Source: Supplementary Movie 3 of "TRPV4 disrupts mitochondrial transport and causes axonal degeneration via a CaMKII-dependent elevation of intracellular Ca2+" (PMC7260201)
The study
The authors express human TRPV4, a calcium-permeable cation channel, in Drosophila neurons and ask what a mutation that causes inherited neuropathy in people (R269C) does to them. They compare flies with no TRPV4, normal TRPV4, R269C, and R269C plus a second mutation that blocks the channel pore (M680K).

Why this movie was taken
It is one of four movies of calcium in class IV dendritic arborization (C4da) sensory neurons, filmed where their axonal projections lie in the larval ventral nerve cord. The neurons carry membrane-tethered (myristoylated) GCaMP5, brighter when calcium rises, shown in grey. From the order in the text this one is most likely TRPV4 R269C at moderate expression, but the caption does not say so. The larva is dissected in HL3 saline with 2.0 mM calcium; no added drug is described. Single panel, widefield microscope, 63x oil objective, 4 frames per second for about 1 min; the printed clock runs from 0 to 58 s. Scale bar 10 µm.

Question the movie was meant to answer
Without added stimulation, does the calcium signal in these axonal projections change over a minute, and if so where and how often?

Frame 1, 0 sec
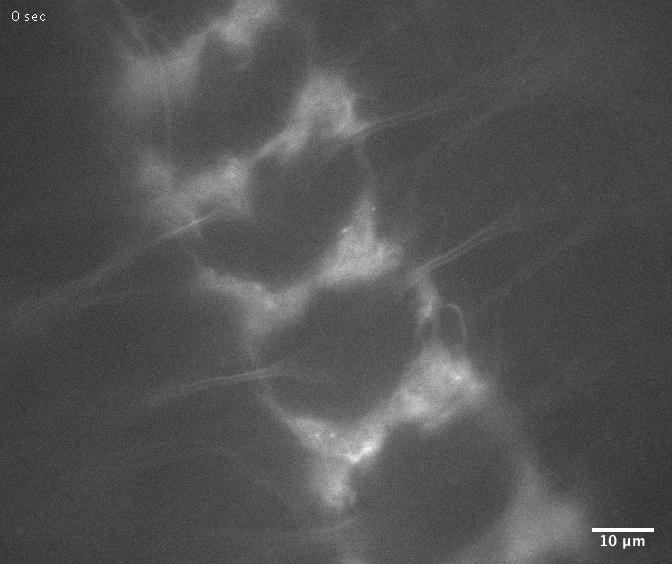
C4da neurons are the larva's nociceptors. Their cell bodies and dendrites lie in the body wall, and their axons run through the segmental nerves into the ventral nerve cord, where they form a ladder of terminals. Here the thin fibres at the sides are incoming axon bundles. They feed paired terminal fields in successive segments, which are joined across the midline by commissural branches and along the cord by fine longitudinal connectives; the dark spaces between are neuropil without C4da axons.

In other work, noxious heat, harsh touch or intense light makes these neurons fire, and calcium entering the terminals through voltage-gated channels drives transmitter release. Without a stimulus, calcium should stay low. The experiment asks whether human TRPV4, probably R269C here, adds its own calcium entry, either directly through its pore or by depolarising the axon until it fires.

At the start, GCaMP reports a modest signal in every segment, with no segment standing far above the rest. One posterior segment is somewhat brighter, with small bright spots along its commissure and in one terminal field. These may be local calcium elevations or densely packed terminal membrane, since the sensor is membrane-tethered, and focus differs between segments. Only change over time can separate these.

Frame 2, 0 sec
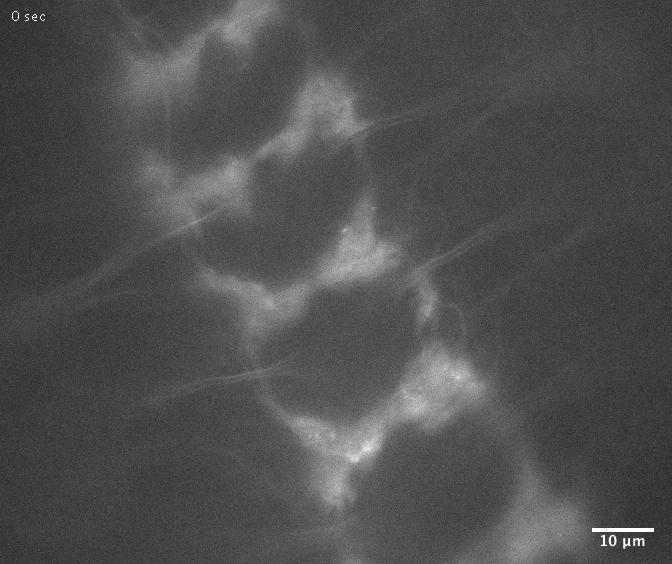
The C4da terminals stay at their resting level over this fraction of a second. No segment brightens, and no calcium rise travels along an incoming axon bundle, a commissure or a longitudinal connective. If R269C channels are present, as seems likely, any leak through them is not producing a visible surge at this moment. A small steady calcium entry balanced by pumps and exchangers would look the same, because GCaMP brightness alone gives no absolute calcium level.

The bright spots in the more posterior segment hold their positions. That fits dense terminal membrane, but GCaMP5 signals take several hundred milliseconds or more to decay, so the interval is too short to rule out local calcium. The finest axons and the small lateral loop look slightly fainter, which is more likely a slight focus shift or early bleaching than a fall in calcium. This serves as the baseline for judging later changes.

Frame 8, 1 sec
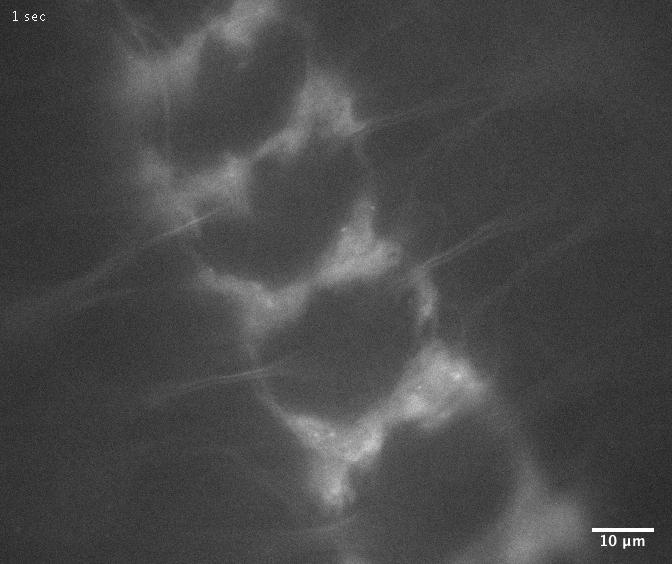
Two small patches of C4da terminal in the posterior segment lose their extra GCaMP signal over about a second and a half, while most of the ladder stays near rest. The bright streak on the commissure, beside the field with the small spots, fades gradually until it nearly matches the adjoining axons. Across the midline, where the commissure enters the opposite terminal field, a fainter patch peaks at about half a second and has faded by 1.5 s. The small spots keep their places and outlast both, so bleaching alone is unlikely, although bleaching does dim the whole view.

These look like local calcium rises, the streak's having begun before the recording, with pumps and exchangers clearing calcium and the slow sensor following. The opposite patch is the stronger hint, because it brightens slightly before it fades. The persistent spots still fit dense membrane. A focus shift is a real alternative, because the fine lateral loop fades too and the cord is drifting slowly.

No rise travels along an axon and no segment rises as a whole, so there is no sign of a volley or of a large R269C-driven calcium entry. If either patch brightens again in place, local calcium becomes the better explanation.

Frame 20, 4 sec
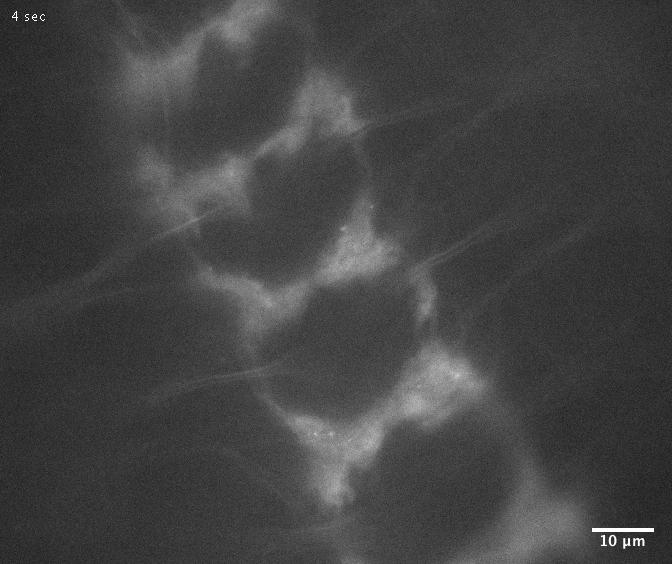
The C4da terminals stay quiet for these two and a half seconds, drifting slightly downward rather than firing. The GCaMP signal eases off a little in the posterior segment, most visibly along its commissure and lower terminal lobe, while the more anterior segments change less. The decline is gradual, and no rise precedes it.

The commissural patch that faded earlier does not brighten again, so the idea of a local calcium rise there gains no new support. A slow return toward rest remains possible, with pumps and exchangers removing residual calcium, but bleaching or a small focus change could also produce this decline. Focus probably contributes, since tiny spots in the neighbouring anterior terminal field become crisper without that whole field brightening. The paired spots in the posterior segment hold their positions for seconds, which favours fixed structures such as dense membrane or sensor-rich vesicles over brief calcium events.

If R269C is present, its channels have so far produced no visible surge; intermittent activity could still follow.

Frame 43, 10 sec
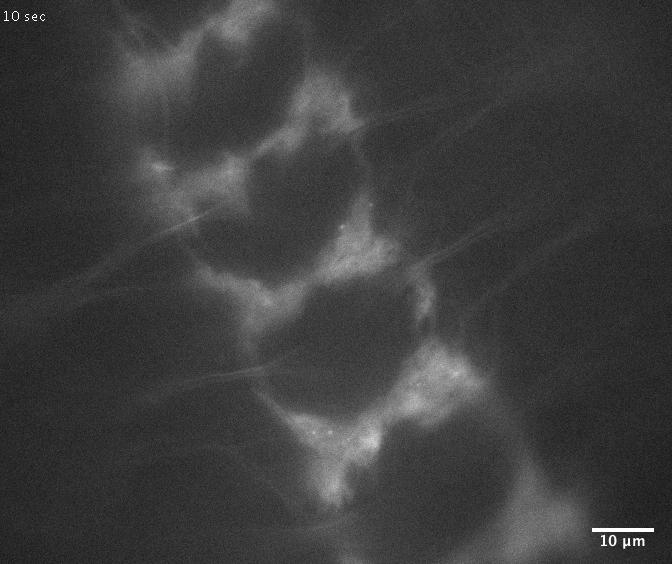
The C4da terminals begin to raise calcium in short stretches, one after another and in several segments. From about 4.5 to 6 s a patch brightens in the field one segment anterior to the brightest, on the side of the fixed spots, and a second follows about 6 µm away near 6 s. At 8 s a short streak appears at the lateral edge of the field two segments anterior. At about 8.5 s a spot flashes for under a second where the posterior commissure enters the field opposite the fixed spots, the site of the fading patch at 0.5 s. At 9 s a patch brightens on the other side of that commissure, near the early streak. Only the 8 s streak and the 9 s patch are still bright at 10 s.

Each rise spans about 2 to 3 µm and exceeds its own earlier level by roughly 15 to 40%, while its neighbours barely change, so a general focus shift is unlikely. Return to two early sites supports a calcium origin for those patches.

Calcium is probably entering short axon branches, perhaps through R269C channels or voltage-gated channels they help open; release from internal stores is another possibility. In endothelium, TRPV4 signals are likewise reported to stay within a few micrometres of the channels (PMC6692577). No broad volley is visible.

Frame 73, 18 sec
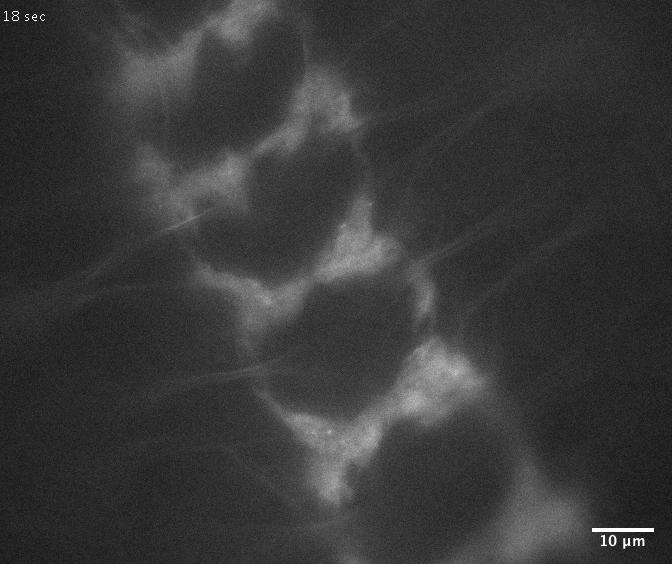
The C4da terminals clear the first two rises and start a cluster of new ones. The posterior patch dims by about 12 s, after two to three seconds. The lateral streak two segments anterior stays bright until 14 s, about six seconds in all, which probably needed continued entry or release, since sensor decay alone would not hold it.

Between about 13.5 and 15 s four short stretches brighten. One lies where the commissure joins the field two segments anterior, opposite the long streak, and a fainter one just beyond the posterior lower lobe. At 14.3 s two more begin almost together: a spot at the edge of the field one segment anterior, on the side opposite the fixed spots, and one where an axon bundle enters two segments anterior, across the midline from it. The last stays in place for nearly two seconds, too long for a passing flicker. From about 15.5 to 18 s the anterior edge of the posterior field opposite the fixed spots brightens, and the rest of that segment rises by about 3 to 5% with it for a second or so. A small spot follows at 17 s one segment anterior.

Most activity is local and scattered, as intermittent R269C opening would be, without proving it. The near-coincident pair could be chance; the faint segment-wide rise hints at occasional firing.

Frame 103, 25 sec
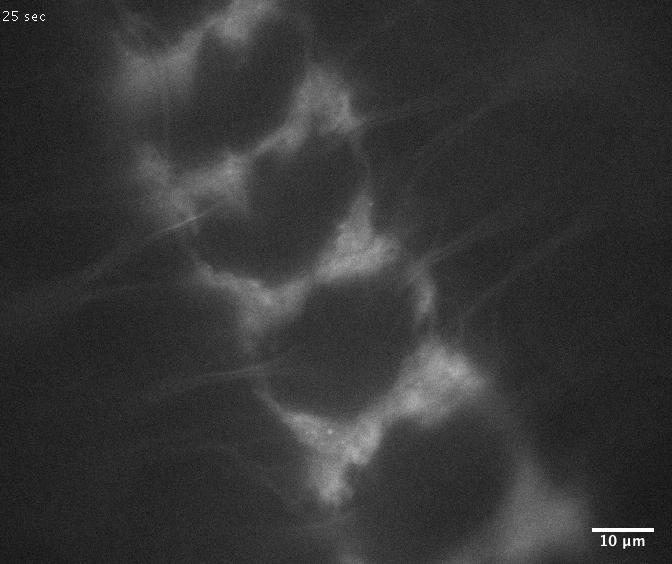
The C4da terminals keep producing small, separate calcium rises, about one each second. At 18.5 s the lateral streak two segments anterior brightens again at the same place as the six-second event, and is gone by 20 s. From 19.5 to 21 s the tip of the posterior lower lobe brightens, and at 20 s so does a branch at the commissure junction across the midline, two segments anterior. From 22 s a patch rises where the posterior commissure meets the field with the fixed spots, close to the 9 s event, and it is still raised at 25 s. At about 23 to 24 s three others join: one beside the recurring lateral streak, one in the field one segment anterior, and an isolated spot next to an incoming axon behind that field. The isolated spot reaches about 40% above rest and fades in place over nearly two seconds, which suits calcium in a thin branch better than moving tissue.

Recurrence at the lateral streak and the posterior junction suggests that certain branches are prone to calcium entry, perhaps where R269C channels cluster or where local depolarisation opens voltage-gated channels; repeated store release would look similar. Most neighbouring axons stay steady, so neither a focus shift nor a segment-wide axon volley fits well.

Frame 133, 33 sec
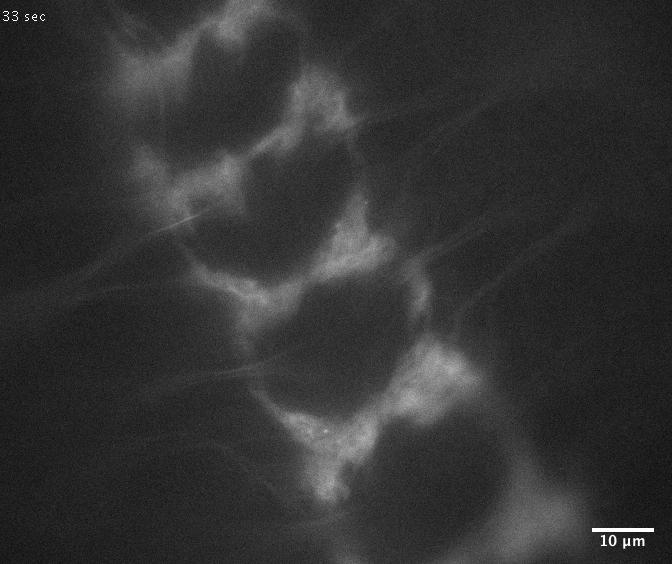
The C4da terminals now show both scattered local rises and a modest rise across one whole segment. From about 27 to 29 s both terminal fields of the posterior segment gain roughly 5 to 10% together, while the segments on either side stay flat. Light around those fields rises too, where refocusing should make it fall, so a shared calcium rise, perhaps from firing in several axons, is the better reading, with moderate confidence. It sits on two longer local events: the patch at the commissure junction, up since 22 s and gone by about 30 s, and one at the lateral edge of the opposite field, from 25.5 to 30 s.

Other rises stay confined. A stretch of longitudinal connective flashes at 26 s. At 29 s a patch brightens one segment anterior. At 29.5 s the posterior edge of the field opposite the fixed spots brightens for about three seconds, at 30 s a spot begins at the medial edge of a field two segments anterior and lasts until about 33 s, and at 30.5 s a spot lights near the fixed spots. The cord shifts by about a micrometre at 31 to 32 s, so a streak seen one segment anterior at 32 to 33 s is provisional.

Local R269C entry and occasional firing could coexist, the one triggering the other; store release remains possible.

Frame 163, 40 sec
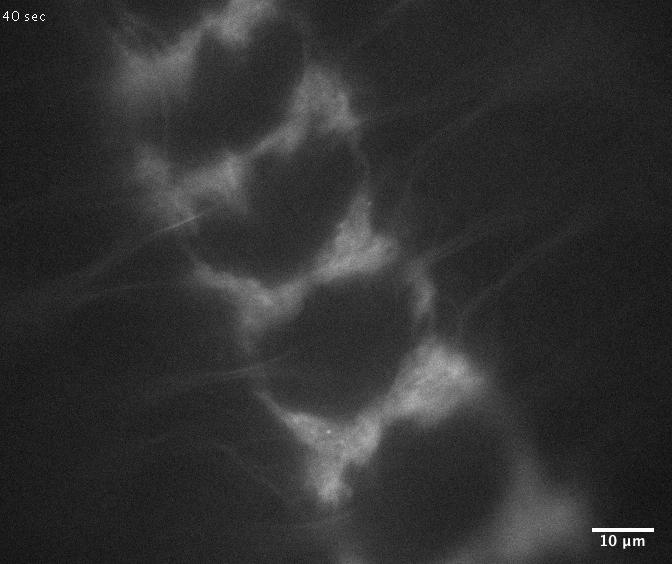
The C4da terminals continue to raise calcium locally, one branch at a time, through most of these seven seconds. At 33.5 to 34.5 s a small patch brightens in the posterior segment where the commissure enters the field opposite the fixed spots, the site already active at 0.5 and 8.5 s. From 34 to 36 s the lateral edge of a field two segments anterior brightens where an axon bundle reaches it. At 37 s a short stretch lights one segment anterior, where the longitudinal connective leaves the field toward the posterior segment, and lasts about a second. At 38.5 s a faint, brief rise occurs two segments anterior, near the medial spot of 31 s. After about 39.5 s no new rise is clear.

The rises are separated in time and place, and no field or segment rises with them, which argues against a shared volley here. Successive events in different segments are what sparse, independent R269C openings would give, perhaps amplified by voltage-gated channels; sporadic store release would look the same.

The provisional streak one segment anterior has faded by 34 s, which suits a short calcium rise, though the tissue shift keeps it uncertain. Each site returns near its earlier level, so pumps and exchangers are probably keeping pace.

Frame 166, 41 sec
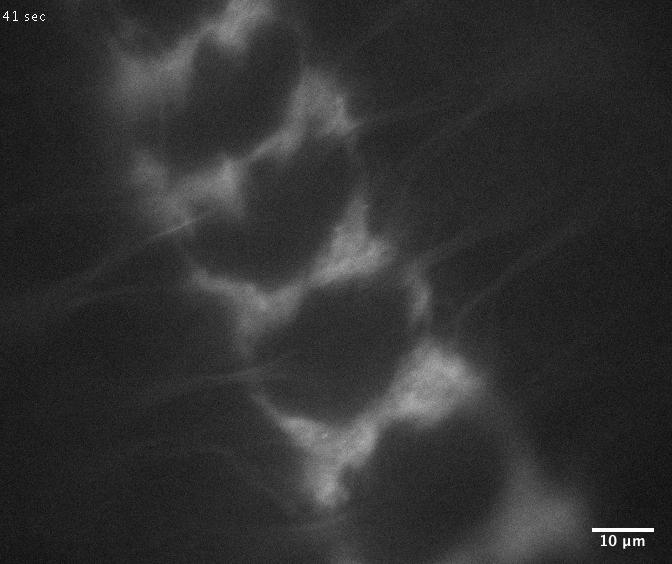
The C4da terminals stay quiet over this fraction of a second, as they have since the last faint rise ended around 39.5 s. No terminal field, commissure or connective shows a new local rise, and the sites active earlier, including the field opposite the fixed spots, stay close to their surroundings. With rises coming about every second or two, a gap this short needs no special explanation.

The whole ladder shifts by roughly half a micrometre and softens slightly by 41 s. The fine connectives and the sharpest fixed spot in the posterior segment lose contrast together, while the broad terminal fields hold nearly the same brightness. That pattern fits a small tissue or focus movement rather than falling calcium, and the spot's wavering sharpness still suits a small fixed structure.

If R269C channels are present, they are not producing detectable surges here. Their openings may be infrequent, or too small or balanced by calcium extrusion for GCaMP to show. The lull cannot tell channel entry from sporadic store release.

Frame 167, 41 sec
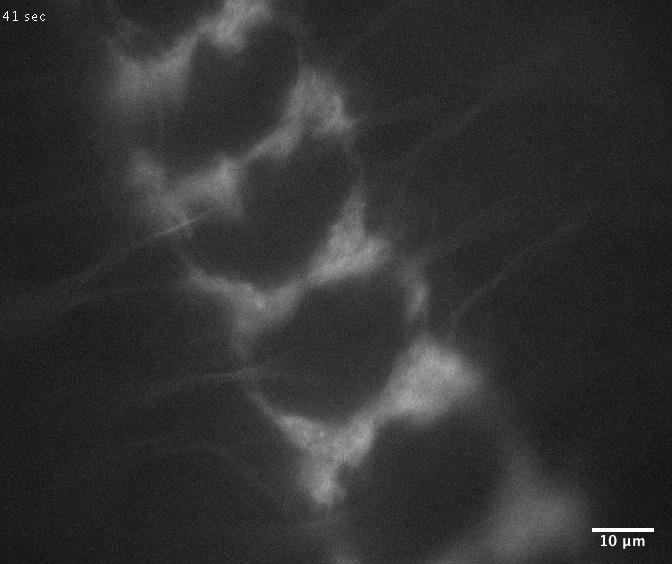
The C4da terminals stay quiet over this fraction of a second while the nerve cord itself moves slightly. The posterior segment's lower lobe, the longitudinal connective beside it and the entry point of an incoming axon bundle all shift a little in the same direction. Several fine axons and the anterior fields regain sharpness, so the softening noted just before was probably a passing change of focus, as suggested. No terminal field or commissure gains signal beyond this.

The small brighter patches inside the posterior fields are present both before and after the shift, so they are not new calcium rises. Residual muscle contraction in the dissected larva could cause the movement, although drift of the preparation would look the same.

TRPV4 can respond to mechanical stress in other cells, but this small displacement brings no visible calcium response within the interval. That is too short to exclude a delayed one.

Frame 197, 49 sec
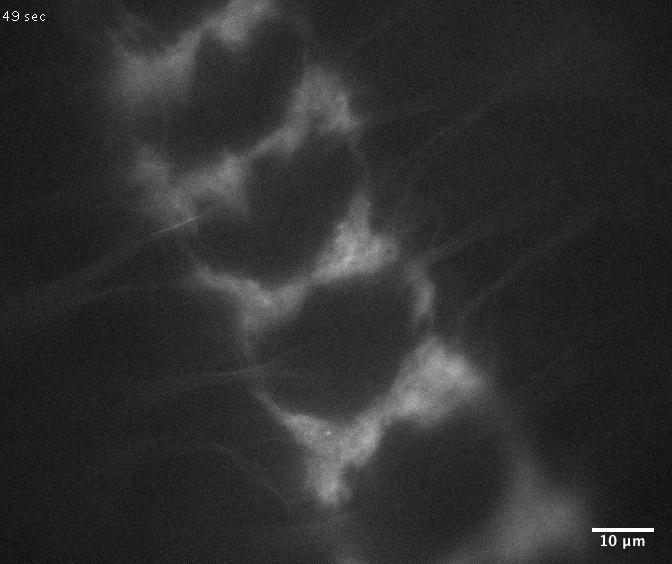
The C4da terminals resume local calcium rises as the cord settles, several of them close together. At about 43.5 to 44 s three patches brighten within roughly half a second: one in the posterior segment where the commissure meets the field with the fixed spots, one inside the opposite field, and one where the next anterior commissure enters its field. The first lies at the junction active at the start, near 9 s and from 22 to 30 s, so this region clearly recurs. The third brightens again at 45.5 to 46.5 s, and the lateral streak site two segments anterior flashes at about 45.5 s.

From 46.5 to 48.5 s a spot reaches nearly 40% above rest at the anterior edge of the posterior field, where the longitudinal connective enters; the connective itself does not brighten. From 47.5 s a streak rises one segment anterior, and by 48.5 s the field around it and the posterior segment are beginning to rise a little as well.

Recurring regions may hold more R269C channels or voltage-gated channels that they readily recruit; repeated store release would also fit. The cluster comes at the end of about three seconds of tissue movement, so a mechanical trigger through TRPV4 is conceivable, but similar rises occurred without movement, and the near-coincidence could be chance.

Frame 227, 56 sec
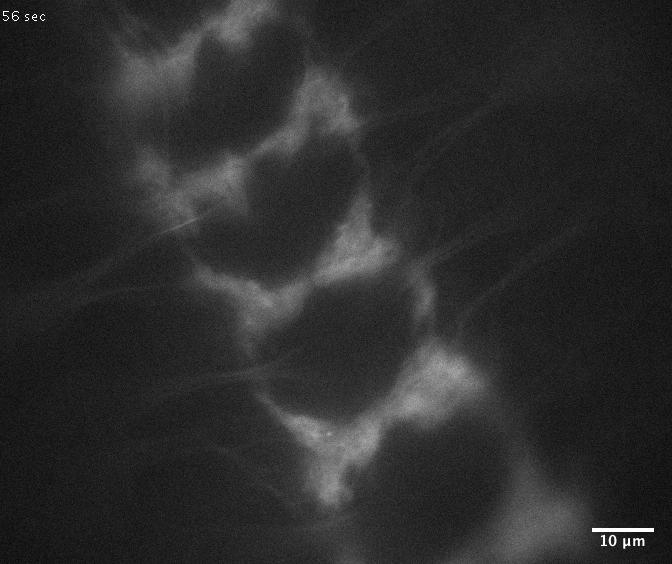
The C4da terminals end a broad, modest rise, pass through their quietest stretch, then resume local events. The streak one segment anterior peaks near 48.5 s and is gone by about 49.5 s; its repeated detection over two seconds makes it a real short-branch rise. Around it, that field and both posterior fields rise by about 4 to 7% in two brief humps, near 48.5 and 50 s. This resembles the segment-wide rise at 27 to 29 s and may reflect firing in several axons, though at this size a focus change is harder to exclude.

From about 50.5 to 52.5 s no clear rise appears. Then, from 52.5 to 54 s, a thin filament brightens weakly in the posterior segment where the commissure enters the field opposite the fixed spots, close to the site active at 8.5 and 33.5 s. From 54.5 s a spot rises next to the fixed spots, and from 55 s another appears at the anterior edge of a field two segments anterior; both are fading by 56 s. The fixed spots keep their places throughout.

The lull is no longer than random, independent events would leave, so it need not mean that channels shut together. Sparse R269C opening or sporadic store release fits equally. No build-up appears, so extrusion probably keeps pace with entry.

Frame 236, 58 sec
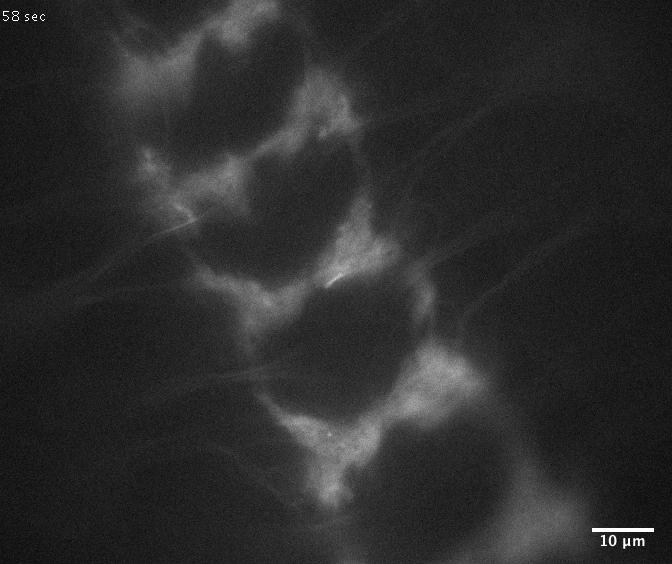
The C4da terminals end the recording with a cluster of local rises: several thin branches in two segments raise calcium within about a second. Near 57 s a streak begins one segment anterior to the brightest, where the commissure meets its terminal field, and grows through 58 s into a thin line about 4 µm long, some 60% above rest, the strongest rise of the movie. Also near 57 s, in the next segment anterior, a branch about 4 to 5 µm long meeting an incoming axon and a patch farther along that lateral edge brighten. The branch lies close to the entry point active at 15 s. At 57.6 s a small streak follows in the opposite field. The posterior segment shows at most a faint change, and the incoming axon stays steady, so a general focus change is unlikely.

The thin, straight outlines suggest calcium filling single axon branches. The close timing could be activity in one axon whose branches span both segments, since firing in one neuron need not light a whole segment. But local rises are so frequent that a cluster like this could also arise by chance. R269C entry could depolarise an axon and recruit voltage-gated channels, although no travelling rise is resolved and store release remains possible. The recording ends before these signals decay.

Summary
C4da nociceptors carry body-wall signals into the ventral nerve cord, where their axons form a ladder of terminals. Calcium entering these terminals can drive transmitter release, while pumps and exchangers restore rest. Membrane-tethered GCaMP reports the balance.

Here the terminals raise calcium in short branches almost throughout the minute. Two patches are bright at the start and fade by about 2 s. From about 4.5 s rises follow one another in several segments, each about 1.5 to 4.5 µm long, mostly 15 to 40% above rest. Most last one to three seconds; one lasts six seconds (8 to 14 s) and one seven to eight (22 to 30 s). The posterior segment also rises as a whole by 5 to 10% at 27 to 29 s, and weaker broad rises come near 16, 48.5 and 50 s. At 57 to 58 s branches in two segments brighten almost together.

R269C channels, if present, could admit calcium directly or depolarise branches enough to open voltage-gated channels. In cell lines R269C raises TRPV4 activity (PMC9010760). Store release is also possible, and in endothelium it amplifies TRPV4 signals (PMC6692577). No sustained build-up appears, although strong bleaching would hide a slow one.

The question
Yes: without added stimulation, calcium changes locally and repeatedly. The rises occupy short stretches of terminal field, commissure junctions, points where axons enter and one longitudinal connective. I count about forty, several weak, or about two every three seconds across the visible segments. They need no rhythm: the few gaps, the longest clear one about three to four seconds without an ongoing or new local rise, are what random timing would give. The clearest are at 8 to 14, 9 to 11, 15, 24, 29, 34, 44, 47 and 58 s.

The three companion movies show far fewer: the same search finds four to seven candidates in each, some of them tissue movement, against more than forty here. That fits a channel-dependent effect, but one movie per condition, whose genotypes I infer only from their order, cannot prove it. Overlapping axons, slight movement, bleaching and one focal plane also hide or mimic small events.

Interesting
Some regions recur. The junction of the posterior commissure with the field holding the fixed spots is active at the start, near 9, from 22 to 30 and at 44 s; the junction with the opposite field at 0.5, 8.5 and 34 s; a lateral streak two segments anterior at 8, 19 and 45.5 s. They may hold more channels or be more excitable. I am confident the regions recur, less so that the same branch does. Sparse labelling and tagged TRPV4 could test this.

The rise of the whole posterior segment at 27 to 29 s involves both sides while neighbouring segments stay flat. It may be firing in several axons, on top of local entry. Confidence is moderate, because small focus changes can also shift field brightness. The 57 to 58 s cluster could be one neuron's branches firing, or chance: random timing gives so tight a cluster about one time in ten. Single-neuron labelling, faster volumetric imaging and tetrodotoxin would help.

Calcium stays confined to a few micrometres, yet durations range from under one second to about eight. Long events may reflect prolonged channel opening, store release or slow local clearance. I am confident durations differ, but unsure why. The M680K pore block, a TRPV4 antagonist, calcium-free saline and store depletion could separate the sources; blocking pumps or mitochondrial uptake could test clearance.

